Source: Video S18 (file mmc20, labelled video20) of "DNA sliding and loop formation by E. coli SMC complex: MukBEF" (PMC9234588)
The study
The author uses single-molecule TIRF microscopy with purified proteins, with no cells, to study how MukB, its partners MukE and MukF, and ATP interact with DNA. Either DNA or MukB is fixed to a PEG-coated glass surface.

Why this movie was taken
It belongs to the assay with MukB fixed. His-tagged MukB was mixed with linear 48.5 kb lambda DNA at low salt, then held on the glass by an anti-His antibody. Buffer with 150 mM NaCl, MukE, MukF and ATP-Mg2+ was then flowed in. DNA is stained with Sytox orange, shown in grey; the MukB is not seen. Only DNA near the glass is lit strongly. One panel; printed clock 0.0 to 98.1 s; scale bar 5 µm.

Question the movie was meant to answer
How does DNA held by surface-bound MukB behave over time in this higher-salt buffer with MukE, MukF and ATP-Mg2+?

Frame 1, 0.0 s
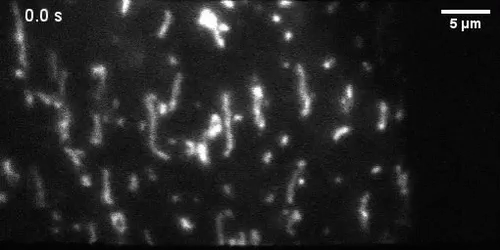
MukBEF is the SMC complex that helps organise the *E. coli* chromosome. MukB dimerises through a hinge, and long coiled coils connect this to DNA-binding ATPase heads; the kleisin MukF bridges the heads and recruits MukE. In other work, ATP binding engages the heads and hydrolysis separates them, changing how the complex holds DNA. Here antibody-held MukB, which is unseen, is the only intended link between lambda DNA and the passivated glass. Contacts formed at low salt are challenged with 150 mM NaCl, which weakens electrostatic binding, while MukE, MukF and ATP-Mg2+ could remodel, release or strengthen them. The test is whether DNA stays put, slides, compacts or leaves.

At clock zero, many DNAs are still held. Some are drawn into lines up to about 7 µm long, well short of the roughly 16 µm contour of full-length lambda DNA, so much of their length is probably slack, folded or out of the illuminated layer. Most lines share one axis, suggesting that flow stretched them between several MukB contacts. Other DNAs are compact spots, perhaps coils held at few points or fragments, while the brightest clumps probably contain condensed DNA or several molecules bridged by MukB. One frame cannot show which contacts are stable, or whether the new buffer has already acted.

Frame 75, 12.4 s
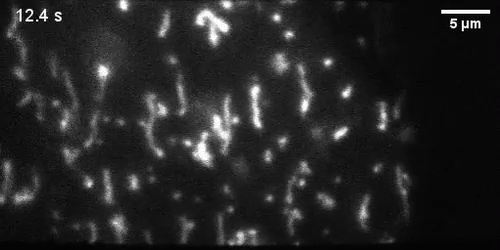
Most MukB–DNA contacts survive these 12 s in 150 mM NaCl, while the DNA between and beyond them fluctuates. Many lines and spots keep their positions, and most lines show no steady shortening that would indicate progressive compaction. Near the centre-left, one DNA pivots about its upper end: its lower end is clear of a neighbouring spot by 0.7 s, then swings to and fro within fractions of a second. It is probably held firmly only at the top. Loose DNA passes along the same axis as the lines, always from their upper toward their lower ends, at roughly 8–9 µm/s. That is far too fast for diffusion of a lambda coil, so buffer is still flowing and probably helps keep the lines aligned.

Some attachments do rearrange. A short DNA on the right collapses into a spot by 0.7 s and remains mostly compact, consistent with losing one contact and recoiling, though active compaction is possible. The large upper clump opens into a branched shape, so its DNA is still flexible. Whether MukB released the passing coils is unclear, and nothing here isolates the effect of MukEF or ATP.

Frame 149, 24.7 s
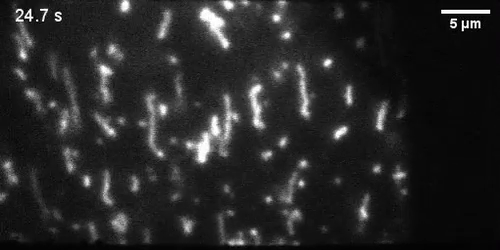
Most DNAs stay anchored for another 12 s, but many contacts evidently hold only part of a molecule while the rest moves freely. One long DNA right of centre keeps its upper end fixed as its lower part curves outward at about 17 s, folds up at 17.7 s, hooks back by 19 s, then straightens. Its bending and brief folding reverse without net shortening, as expected for a fluctuating tether rather than progressive compaction. The upper clump also changes from branched to elongated, so its DNA remains deformable.

At the far right, a DNA reaches about 7 µm below its upper end at 15–16 s, is still extended at 19 s and has recoiled into a few spots by 20 s. It partly reappears at 20.7 s and is compact again to 24.7 s. Losing a lower contact would explain one collapse, but a free tail that folds or leaves the lit layer explains the partial return better. A shorter nearby DNA likewise alternates between spot and line. Blurred coils cross the field along the lines' axis at about 8 µm/s, so flow continues. Whether MukEF or ATP stabilises or loosens these contacts cannot be told from this movie alone.

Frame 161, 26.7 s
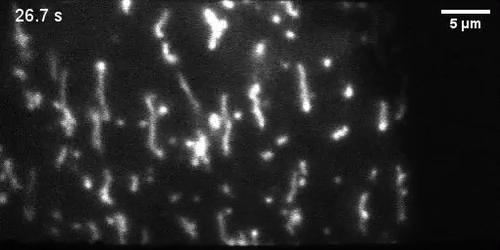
Most MukB contacts hold through these two seconds, while partly tethered DNA reaches repeatedly into the liquid. At the far right, the DNA that had recoiled into spots re-extends below its upper end by about 25.7 s and is still 5–6 µm long at 26.7 s. Its shortening therefore needed neither loss of a lasting contact nor active compaction, because a tether held at one end can recoil and re-extend.

Two loose, compact DNAs seem to pass the bright line near the centre, one at 25.0–25.7 s and another at 26.4–26.7 s. If each is one molecule, both travel down the shared axis at roughly 6–8 µm/s, as expected if the same flow carries them. That flow may help stretch tethers held at their upper ends. A faint DNA left of them likewise keeps its upper end while its lower part hooks, then lengthens. Where the loose DNA came from is unknown.

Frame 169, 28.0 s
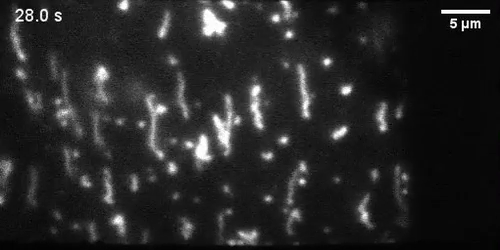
Most MukB contacts still hold, while the DNA they leave free both opens and recoils, which argues against one-way compaction. Near the centre, a compact DNA still folded at 27.4 s has spread by 28.0 s into a line about 3.5 µm long, with its upper end roughly in place and its lower end against a neighbouring line. Probably slack folded DNA was drawn out by flow from a fixed point. To its left, the faint tether bends, then straightens along the shared axis. Meanwhile a long DNA at centre-left shortens toward its steady upper end, so these opposite changes fit independent tether fluctuations.

A bright segment below the upper-left line vanishes from there; a loose form appears about 6 µm down-axis at 27.4 s, and a new spot about 5–6 µm farther at 28.0 s. If this is one molecule, it moves at about 8–9 µm/s, supporting persistent flow. Whether it had just detached from MukB or was passing through is unclear.

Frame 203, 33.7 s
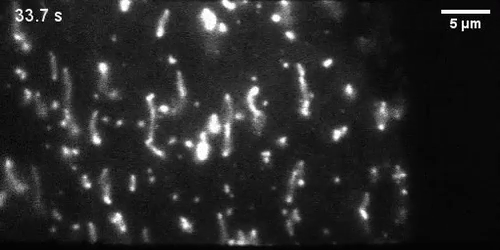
The DNA network stays anchored over these 5.7 s, while its free segments probe their surroundings and touch neighbours without being captured. Left of centre, the faint tether keeps its upper end while its lower part swings onto a bright compact DNA at 29.0 s, is off it by 30.0 s, blurs out of the lit layer and hooks back by 33.7 s. The DNA that had just spread near the centre leaves its neighbouring line by 28.4 s and leans onto the bright clump. It reaches the line again at 31.0 and 32.4 s and lets go each time, so these meetings are not lasting bridges. The upper clump rounds up by 32.0 s, sends out a long strand at 32.7 s and recoils a second later, so even this dense DNA is not locked together.

By contrast, the long DNA beside the faint tether holds both ends. Its smooth lower bend, present from the start, becomes a sharp corner by about 33 s, probably an added surface contact; focus had already sharpened at 28.7 s, so focus alone does not explain the corner. Steady upper ends with mobile lower ends still suit flow.

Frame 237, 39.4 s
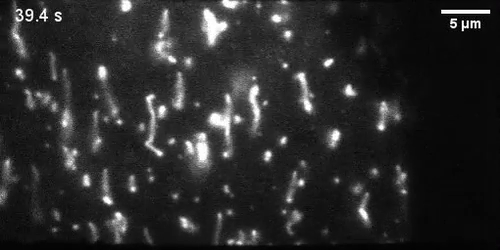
One MukB–DNA contact probably fails here while the molecule stays. The upper-right DNA, a long line, keeps its upper end until 39.0 s; by 39.4 s that end has stepped about 1 µm down-axis and brightened, as if a freed end had recoiled onto the next contact, while the rest keeps its place. Other contacts hold. At centre-left, one DNA keeps its bright upper end and runs out about 5 µm at 34.7 s, meeting its lower neighbour end to end so that the two look like one longer line. It recoils within a second, then extends again at 37.4 and 39.4 s. A loose tail explains this better than repeated MukB-driven compaction. The long bent DNA beside the faint tether keeps its corner throughout, strengthening the case for an extra surface contact there.

Near the centre, compact DNA touches the straight line, then the bright clump, then the line again, so none of these meetings has yet become a stable bridge.

A loose DNA reaches a small fixed spot above the faint tether at 38.0–38.4 s, slows to about 4 µm/s, then crosses the tether at 8–10 µm/s and is past its lower end by 39.0 s. MukB or DNA may have dragged on it briefly, but did not capture it. The coil beside the spot at 39.4 s is therefore probably another molecule.

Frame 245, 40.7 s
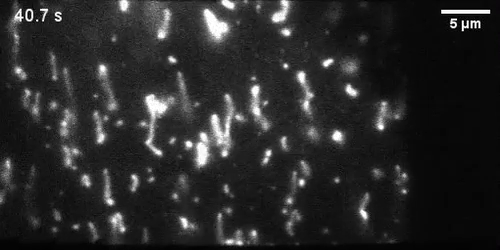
Loose DNA keeps sweeping over the anchored molecules without being caught. The coil beside the small fixed spot at 39.4 s has probably moved on by 39.7 s, and another compact mass is level with the area above that spot at 40.1 s. It advances about 2.7 µm in each third of a second, passes the spot's level by 40.4 s and lies on the upper end of the kinked DNA and its compact neighbour at 40.7 s. This steady 8 µm/s shows no pause on MukB or on held DNA, and the kinked DNA below keeps its shape. Whether the mass is now caught or merely overlapping cannot yet be told. The upper-right DNA keeps its new, lower upper end, so the contact lost at about 39 s has not re-formed.

The faint tether fans out from its fixed upper end, then re-extends to nearly 5 µm. Near the centre, the compact DNA opens again into a line meeting the straight line's lower part, as at 28.0 s. This repeated unfolding suggests slack DNA on a lasting anchor, not stable compaction by MukBEF.

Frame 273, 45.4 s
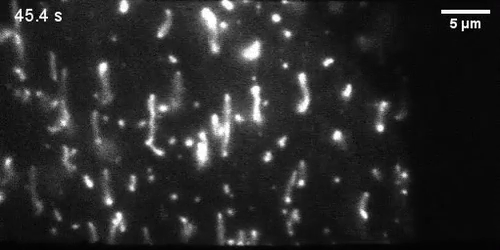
MukB-held DNA lets passing molecules go by without visibly keeping or slowing them. The mass lying on the kinked DNA at 40.7 s has moved off by 41.1 s, and a new one appears at the small fixed spot. That one lies across the faint tether's lower end and the compact DNA beside the kinked line at 41.4 s, and is below both by 41.7 s. If this is one molecule, it moves 3–4 µm in each third of a second, about 10 µm/s, with no pause. Both anchored DNAs keep their places, so their contacts outlast these encounters.

Another bright mass appears beside the upper clump at 44.7 s and is 4–5 µm farther along by 45.4 s, a similar drift once it leaves the clump. It probably came from upstream, since the clump persists and extends a strand, but shedding from the clump is possible.

The faint tether briefly touches its compact neighbour at 44.7 s, and the central folded DNA balls up at 44.1 s before reopening. Neither shows lasting bridging or compaction.

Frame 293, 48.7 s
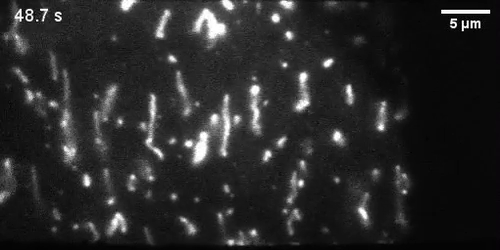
Two anchored DNAs probably come off MukB here. The bright compact DNA beside the kinked line, which had kept its place through repeated collisions, is still there at 45.7 s. Its site is empty at 46.1 s and stays empty; a bright spot about 2 µm away, mostly down-axis, at 46.1 s may be the freed molecule. Then the centre-left DNA, whose bright upper end had held through repeated recoil and extension, keeps that end at 48.1 s. By 48.7 s the site is empty, and a tilted line lies about 2 µm down-axis and to one side, touching its lower neighbour. Losing the upper contact fits best, perhaps with a remaining contact or entanglement slowing the DNA, though another molecule passing while this one left the lit layer is possible. Neither loss can be assigned to salt, MukEF or ATP.

Most other contacts hold. Right of the straight central line, one DNA keeps its upper end while its tail swings out to nearly 6 µm at 46.1 s, folds up at 47.4 s, then re-extends. The bright clump and central compact DNA join at 47.1 s, part, then form an arch to the straight line at 48.1 s that is gone by 48.7 s: transient meetings, not stable bridges.

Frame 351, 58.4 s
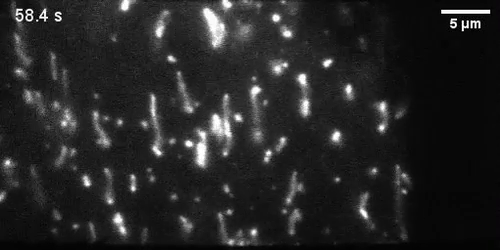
The probable release at centre-left is strengthened: the tilted DNA has become a loose mass drifting down-axis at 49.1–49.4 s and is then gone. The vacated anchor site stays empty through 58.4 s, and its lower neighbour remains. MukB may therefore lose individual molecules while most tethers persist.

The kinked DNA also relaxes. Its sharp corner opens by about 51.7 s, and by 58.4 s the DNA runs nearly straight to a short foot, while its two ends stay almost in place. The extra contact I proposed at the corner was probably lost or loosened, so holding at one point can fail without freeing the molecule.

The central compact DNA meets the straight line at 50.4 s, arches against it at 52.1 and 53.4 s, and is clear by 55.4 s. This longer encounter might be transient bridging by MukB or simple entanglement, but it still comes apart. To its right, the tethered tail reaches its longest near 56.7 s, arguing against steady compaction despite MukEF and ATP.

A loose mass lies at a small spot below the upper-right pair at 58.4 s; this moment alone cannot distinguish capture from passage.

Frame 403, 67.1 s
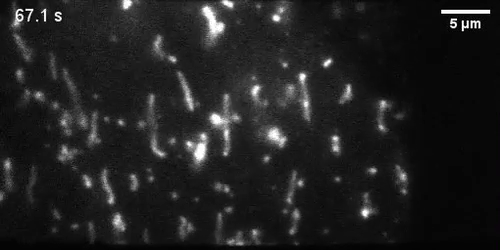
MukB-held DNA keeps most of its attachments, while slack segments repeatedly meet and may briefly cross-link. The central compact DNA touches the straight line at 61.4 s, then by 65.4 s reaches it in a Y shape as the line bows toward the small spot on its far side. At 67.1 s the line is straight again, crossed by DNA between compact DNA and spot. The bowing suggests real mechanical coupling, through MukB or entanglement, though overlap with thermal bending remains possible.

A loose DNA mass lies on the right-hand tether's anchor at 66.4 s, about 3 µm down-axis at 66.7 s and about 5 µm at 67.1 s, when the tether itself shows only a short hook. The mass is probably a passing molecule carried by flow rather than the tether's own tail; recoil of the tail, or its movement out of the lit layer, would explain the hook, and re-extension would favour either over breakage.

The mass seen at a small spot at 58.4 s was not held: it is about 2 µm farther on by 58.7 s. The kinked DNA shows a gentle lower bend again, like that before its sharp corner formed. Slack between its two held ends would explain this, so a re-formed middle contact is not needed.

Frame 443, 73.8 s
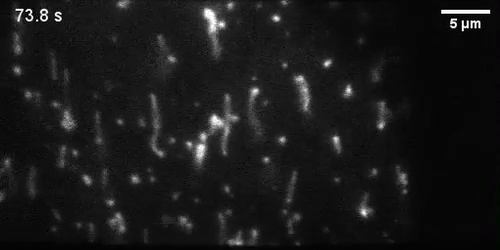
Another MukB-held DNA probably comes off here, and its attachments seem to fail in sequence. The line between the kinked DNA and the straight central line, probably the faint tether, is intact at 67.4 s. At 67.7 s its upper anchor is empty and a bright ball sits at its former lower end, as if the freed DNA had recoiled onto a lower contact or snag. By 68.1 s the ball has opened into a strand reaching down-axis to the bright clump; it curves there at 69.4 s and is gone by 70.1 s, and the upper site stays empty through 73.8 s. Most likely the upper contact failed first, and flow then pulled the DNA from its last hold. The whole field is now dimming, but gradually, which would not empty one site in a third of a second.

The right-hand tether re-extends by 68.1 s and reaches about 5 µm again, which favours recoil over breakage.

The straight line separates from the compact DNA at 69.4 s, then bows toward the far spot at 72.8 s without visibly touching the compact DNA, before meeting it again at 73.8 s. This weakens my case that the compact DNA caused the bowing; thermal bending or contact with the spot would suffice.

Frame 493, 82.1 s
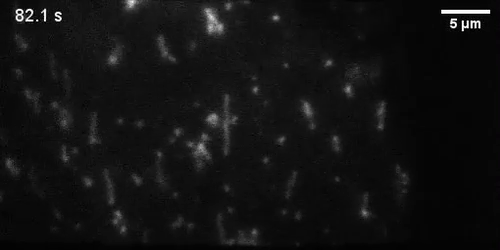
Attachments are now failing one point at a time, and some DNA survives the loss. The kinked DNA holds both ends through 81.1 s. By 81.4 s its upper part has recoiled into a bright ball at the former lower end, with little loss of total signal, and by 82.1 s a faint line about 3.5 µm long trails down-axis from that point. The upper contact probably failed and flow swept the DNA around the lower one. The upper-right DNA, which had already lost one contact at 39 s, behaves similarly: a line at 73.8 s, it is a bright ball about 3 µm down-axis at 74.1 s, then trails from there, probably held by a lower contact.

The tether right of the straight line loses its tail between 74.1 and 74.4 s and never re-extends. Its anchor keeps about half its signal instead of brightening as recoil would predict, and a loose piece of DNA about 5 µm down-axis is gone by 74.7 s. Breakage of the stained DNA, or release leaving a separate fragment, fits best; general dimming is too slow to explain it.

The straight line bends sharply to the far spot at 80.8 s while clear of the compact DNA, favouring contact with the spot. Neither salt, MukEF nor ATP can be singled out.

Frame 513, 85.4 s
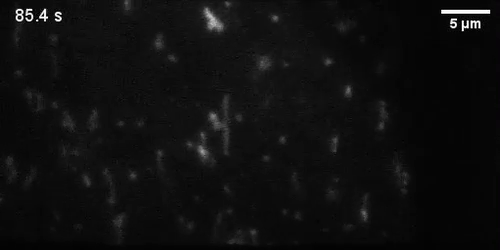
The upper-right DNA, which had been hanging from a lower contact since 74 s, probably comes off completely here, ending a stepwise loss. It still has a bright upper end with a tail at 82.8 s, hooks at 83.4 s and recoils into a ball by 83.8 s. The ball shifts about 1 µm down-axis by 84.1 s, and by 84.4 s the site is empty, with a faint haze about 2 µm away that may be the freed coil; it stays empty at 85.4 s. Loss of the last contacts, recoil and flow fit better than active compaction, which would not by itself remove the DNA. One molecule thus seems to have let go at its upper end, then at a contact farther along, and finally altogether.

The kinked DNA's remnant still trails from its former lower end, so a contact survives there.

The straight line bows toward the compact DNA at 84.1 and 84.8 s while visibly separate from the far spot, then straightens although they still touch. This partly revives coupling to the compact DNA, through MukB or entanglement, but not as a rigid bridge.

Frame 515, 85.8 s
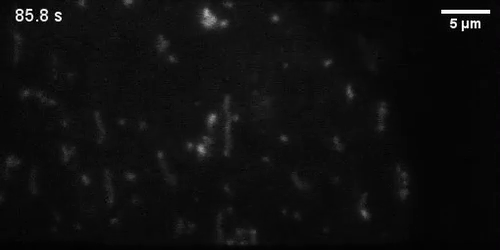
MukB's contacts hold over this fraction of a second, with no new loss visible, while loose DNA keeps washing past. A diffuse coil well to the upper right of the straight central line at 85.4 s is gone by 85.8 s, and only a faint haze lies about 4 µm down-axis. If this is the same molecule, it moves at roughly 10 µm/s or slightly more, near the earlier drift rates. Its dimming suggests it is rising out of the lit layer, where flow would be faster.

The central compact DNA lets go of the straight line and draws back into a spot near its anchor. The line stays straight and attached, so that contact was again not a lasting bridge. At left, one compact DNA reopens into a line about 3 µm long, while its neighbour reaches sideways toward a small spot, perhaps as thermal motion. The kinked DNA's remnant keeps its upper end and swings its tail, further supporting a surviving contact there.

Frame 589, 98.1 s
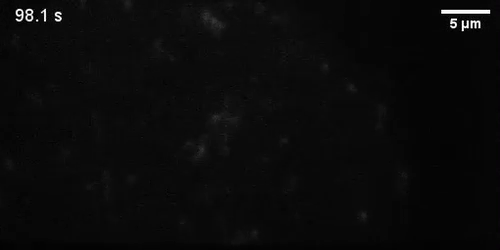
The dimming spreads across anchored DNA and background alike, so it mostly does not report mass release from MukB. What remains stays sharp, so loss of focus is unlikely; weaker illumination, bleaching or loss of dye from the DNA would all fit, since SYTOX Orange binds reversibly, with rates that depend on DNA tension and ionic strength [PMC4557362]. When neighbouring moments are averaged, many attachment sites remain to the end, including the upper clump, the straight line and several DNAs along the right.

Two losses seem real. The compact DNA between the straight line and the far-right lines leaves its anchor by 86.1 s, spreads as it moves about 1.5 µm, mostly down-axis, and is gone by 86.8 s; its site stays empty. The kinked DNA's remnant persists to about 94.8 s but is gone by 96.1 s while similarly faint neighbours remain, so its last contact probably failed.

The compact DNA touches the straight line at times, is clear of it at 92.8 and 95.4 s, and sends a strand across it at 96.8 and 98.1 s. These still look like brief meetings, through MukB, entanglement or overlap. The line looks patchy at 98.1 s, but averaging shows it unbroken. Overall, contacts outlast many collisions but fail individually, without uniform compaction.

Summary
MukB is an SMC dimer whose DNA contacts can be remodelled by its heads, MukF, MukE and ATP. Here unseen, antibody-held MukB anchors stained lambda DNA against 150 mM NaCl. From 0.0 s many DNAs are held as lines or compact spots, while loose DNA drifts past along the lines' axis at roughly 6–10 µm/s, so flow continues throughout. Most anchors persist while slack DNA swings, recoils and re-extends. Neighbouring DNAs meet and part repeatedly (28.0, 31–32, 48.1, 52–55 s).

Individual attachments probably fail: the upper-right DNA's first contact at 39 s, a compact DNA at 46 s, a centre-left DNA at 48.7 s, the faint tether at 67–70 s, the kinked DNA's upper contact at 81.4 s, and the upper-right DNA completely by 84.4 s after a second step at 74 s. Several recoil onto a lower contact before leaving. The field dims gradually from about 62 s, but many sites, including the straight line, remain to the end.

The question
The movie answers this partly. Much DNA stays on surface-bound MukB in this buffer: of 48 bright held sites at 30–36 s, 44 were still found at 52–58 s and 37 at 76–80 s. About half were found at 95–100 s, a likely underestimate because of dimming. Free segments fluctuate, and shortening often reverses, so I see no uniform compaction. A minority probably detach, often one contact at a time (39, 46, 48.7, 67–70, 74–86 s). The movie cannot say whether salt, MukE, MukF or ATP stabilises or releases DNA, because it has no comparison condition, MukB is unseen, and buffer arrival is unmarked. Nonspecific surface sticking is also not excluded.

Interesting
1. Contacts often fail at the upper, upstream end first, and the DNA recoils onto the next one: the upper-right DNA (39, 74 and 84 s), the faint tether and the kinked DNA. The upstream contact of a flow-stretched DNA carries the most drag, so force may set the order. Dye-sensitised DNA breakage could also contribute; the right-hand tether lost its tail in one step at 74.4 s, leaving a dimmer stump. Confidence is moderate for the sequence, low for cause. Test: count survival at different flow rates and light doses, with and without MukEF, ATP or a hydrolysis-deficient MukB.

2. Passing DNA sweeps over MukB-held DNA without being visibly retained; at most one molecule slows briefly (38.0–38.4 s). MukB in this buffer may hold existing DNA better than it captures new DNA, nearby MukB may be occupied, or flow may be too fast. Confidence is moderate for lack of capture in the cases followed, low for cause. Test: flow in differently labelled DNA over labelled MukB, at low and high salt and slower flow.

3. The central compact DNA, straight line and far spot meet and part repeatedly to the end. This could be weak MukB bridging, entanglement or overlap. Confidence is low. Test: track labelled MukB at the junction and pull the DNAs apart, with MukB-free controls.

